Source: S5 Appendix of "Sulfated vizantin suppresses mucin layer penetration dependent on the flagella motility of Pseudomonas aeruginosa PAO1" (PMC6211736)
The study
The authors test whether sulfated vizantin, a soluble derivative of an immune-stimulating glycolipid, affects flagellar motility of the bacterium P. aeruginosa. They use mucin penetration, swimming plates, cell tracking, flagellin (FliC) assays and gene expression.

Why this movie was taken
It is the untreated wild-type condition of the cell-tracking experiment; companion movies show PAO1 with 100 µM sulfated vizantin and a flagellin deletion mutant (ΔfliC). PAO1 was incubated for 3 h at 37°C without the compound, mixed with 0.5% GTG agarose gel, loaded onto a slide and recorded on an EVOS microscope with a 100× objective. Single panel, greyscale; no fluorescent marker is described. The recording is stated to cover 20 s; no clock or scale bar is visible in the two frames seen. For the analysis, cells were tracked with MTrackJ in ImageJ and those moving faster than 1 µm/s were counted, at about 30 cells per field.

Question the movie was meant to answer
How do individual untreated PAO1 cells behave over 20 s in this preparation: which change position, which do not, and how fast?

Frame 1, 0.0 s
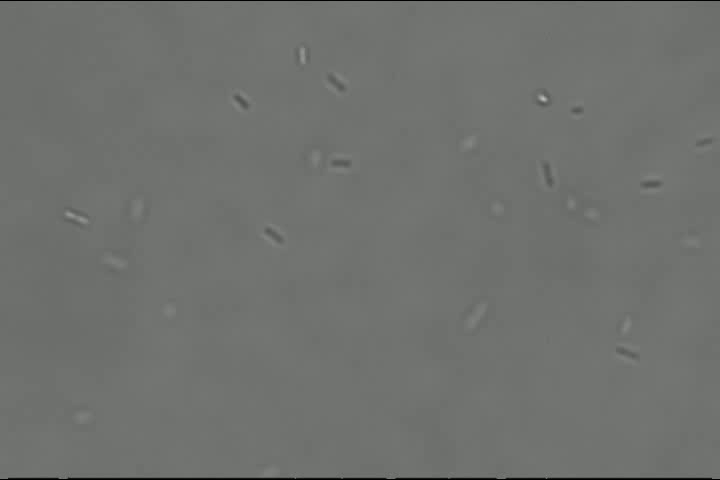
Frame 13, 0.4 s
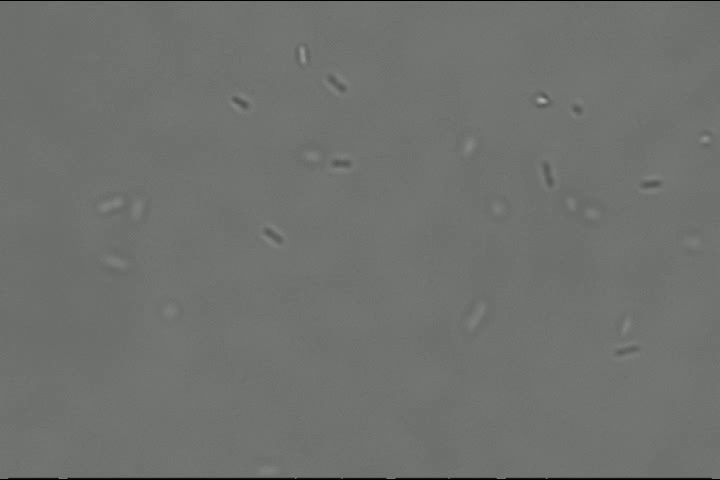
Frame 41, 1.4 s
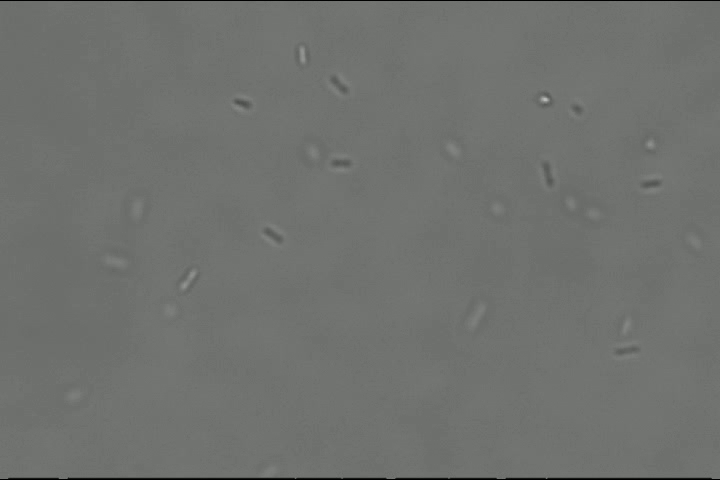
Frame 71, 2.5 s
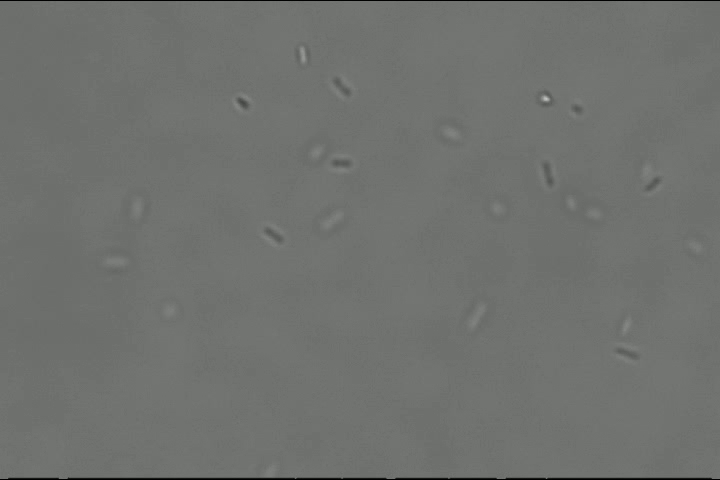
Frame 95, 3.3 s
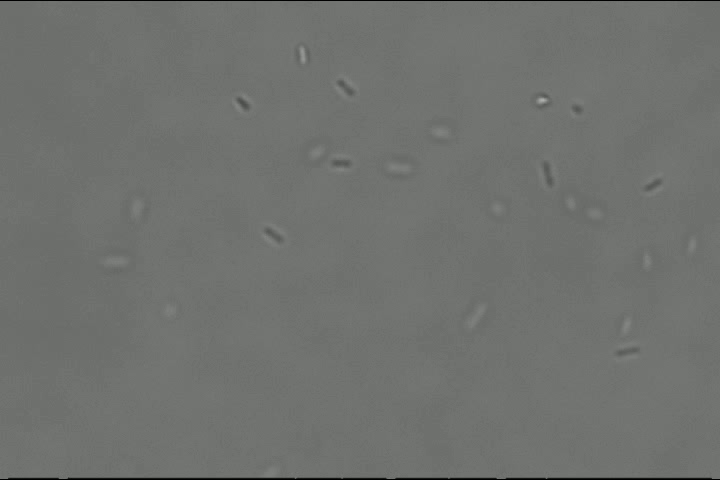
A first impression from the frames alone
Halted swimmers repeatedly stand nearly end-on, then tip flat and often leave. Frames: end-on or near end-on poses accompany halts at 0-4.7 s, about 1.4-2.3 s, 6.3 s, 7-8.9 s, 9.6-10.4 s, 13.5-13.7 s and 16.0 s, in several cells, and tipping over usually precedes travel or a lie-down. The notes describe each case alone. Established: for random directions in three dimensions only a small fraction of poses lie close to the optical axis, and P. aeruginosa can attach reversibly to surfaces by one pole. Inference: stop, stand, tip, go may be a recurring sequence, perhaps polar or flagellar contact with the glass rather than random capture in gel pores. Bright compact spots attract attention, so the enrichment could be selection.

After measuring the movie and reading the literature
Some halted swimmers stand on end, cause unclear
In one movie, six of 18 clearly scoreable halts by swimming bacteria were spent mostly pointing along the line of sight, but about as many halts showed no such pose, most departures that could be scored began lying flat, and whether gel or glass held the cells was not tested.

What holds the cells was not tested: the movie has no depth reference and no flagellar label, so glass contact and gel capture cannot be told apart.

What is seen is this. Swimming rods sometimes halt pointing along the line of sight, as compact bright or dark dots. The clearest, at upper right, rocks for 4.7 s and then leaves flat. The field does not drift, so the poses are real, though there are only about nine distinct images per second. With one rule for stops, and leaving out one tethered cell and one merged outline, six of 18 scoreable stops, in five of seven cells, are mostly end-on; nine show no end-on image. Including everything, it is seven of 25.

Is that more than chance? Six of 18 exceeds a random-direction model of about 10% (P = 0.006); removing two stops that change focus gives four of 18 (P = 0.10). Against runs the answer depends on choices. All tracks together give 21% end-on in stops and 28% in runs. Without the tethered cell and with a strict pose, stops exceed runs and the interval excludes zero, which counts against my first reading; dropping the one 4.7 s stop makes every interval span zero. The excess is therefore possible but rests largely on one cell, and the focus requirement favours bright upright cells.

Does tipping precede leaving? Of 20 departures, eight began flat, four end-on, one intermediate and seven could not be scored. So the sequence occurs but is not the usual one among those scored. A cell aligned with the view also cannot cross the image until it tilts, so part of it is geometry (inference). In two of the six end-on stops the spot goes through focus with little sideways movement, which suggests motion in depth or tipping through focus.

Other movies: under sulfated vizantin one end-on cell rocks for 20 s without leaving, and another goes from flat halt through end-on to flat halt. No rocking upright cell was found without flagellin. With one movie each, this only fits flagellar drive.

The source paper's figure of this experiment, Fig 2D, plots only cells above 1 um/s; passages read suggest gel trapping or glass attachment and mention no tilt. Pausing with repeated reorientation before escape is published for P. aeruginosa in soft agar and E. coli in hydrogel. What is left is a possible end-on preference, unproven here.

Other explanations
1. Polar or flagellar hold on the glass, then release: about 20% overall, about 35% for cell B alone. For: B keeps a fixed peak (sd 2.4 x 1.1 px) for 4.7 s; one upright cell under sulfated vizantin rocks 20 s; polar attachment is known and the source authors suggest glass attachment for non-moving cells. Against: upright cells are both bright and dark, suggesting different heights (inference); B's axis stays near one direction (resultant 0.90), though 9 images per s may alias spinning (lag-1 correlation 0.05, inconclusive). Depth untested.
2. True excess of end-on stops, whatever the cause: about 35%; overlaps with 1 and with the main explanation. For: 6 of 18, P = 0.006; intervals +0.09 to +0.63 and +0.09 to +0.40. Against: all tracks together show 21% v 28%; removing one stop removes the resolved excess.
3. Selection by eye and by the focus gate: likely contributes. For: 9 of 18 scoreable stops show no end-on image. Size of the bias not measured.
4. Drift or playback artefact: excluded for the poses (drift <=0.15 px, neighbours constant).

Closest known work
Nearest: PMC13188907 (opened), P. aeruginosa in 0.05-0.2% soft agar, 3D tracking: runs, reverses and 'pauses' in which the confined body stays nearly still and repeatedly reorients while the flagellum swings between pores, helping escape. Same organism and stop-reorient-leave pattern. Different: gel, and no end-on statistic in passages read. Left as new: only a possible preference for end-on poses, resting on 6 of 18 stops and mainly one long stop.
PMC6502825 (opened): E. coli in hydrogel, trapped cells keep reorienting until they escape.
PMC12205082 (opened): P. putida in agar, runs and immobile episodes.
PMC6855561 (opened): P. aeruginosa tethered by its polar flagellum spins, then lies flat or detaches; no gel.
PMC7820011 (opened): PAO1 turns parallel to a wall on approach.

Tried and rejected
My first statement that no setting gives a resolved stop excess was wrong once R40 is removed and is withdrawn. My statements of 'four segments in three cells' with P = 0.24 used R40 in the total; without R40 it is 4 of 18, P = 0.10. First detector split core and halo and was replaced. Runs are a biased comparison, because running in xy needs a partly flat pose. Stationary in-focus objects <=13 px: 1 of 8 untreated, 3 of 24 treated, too few to separate. Spinning of B: inconclusive at 9 images per s. Deletion mutant: one static small spot (5 px, contrast 19) and no rocking. Speeds in um/s not given, as there is no scale.

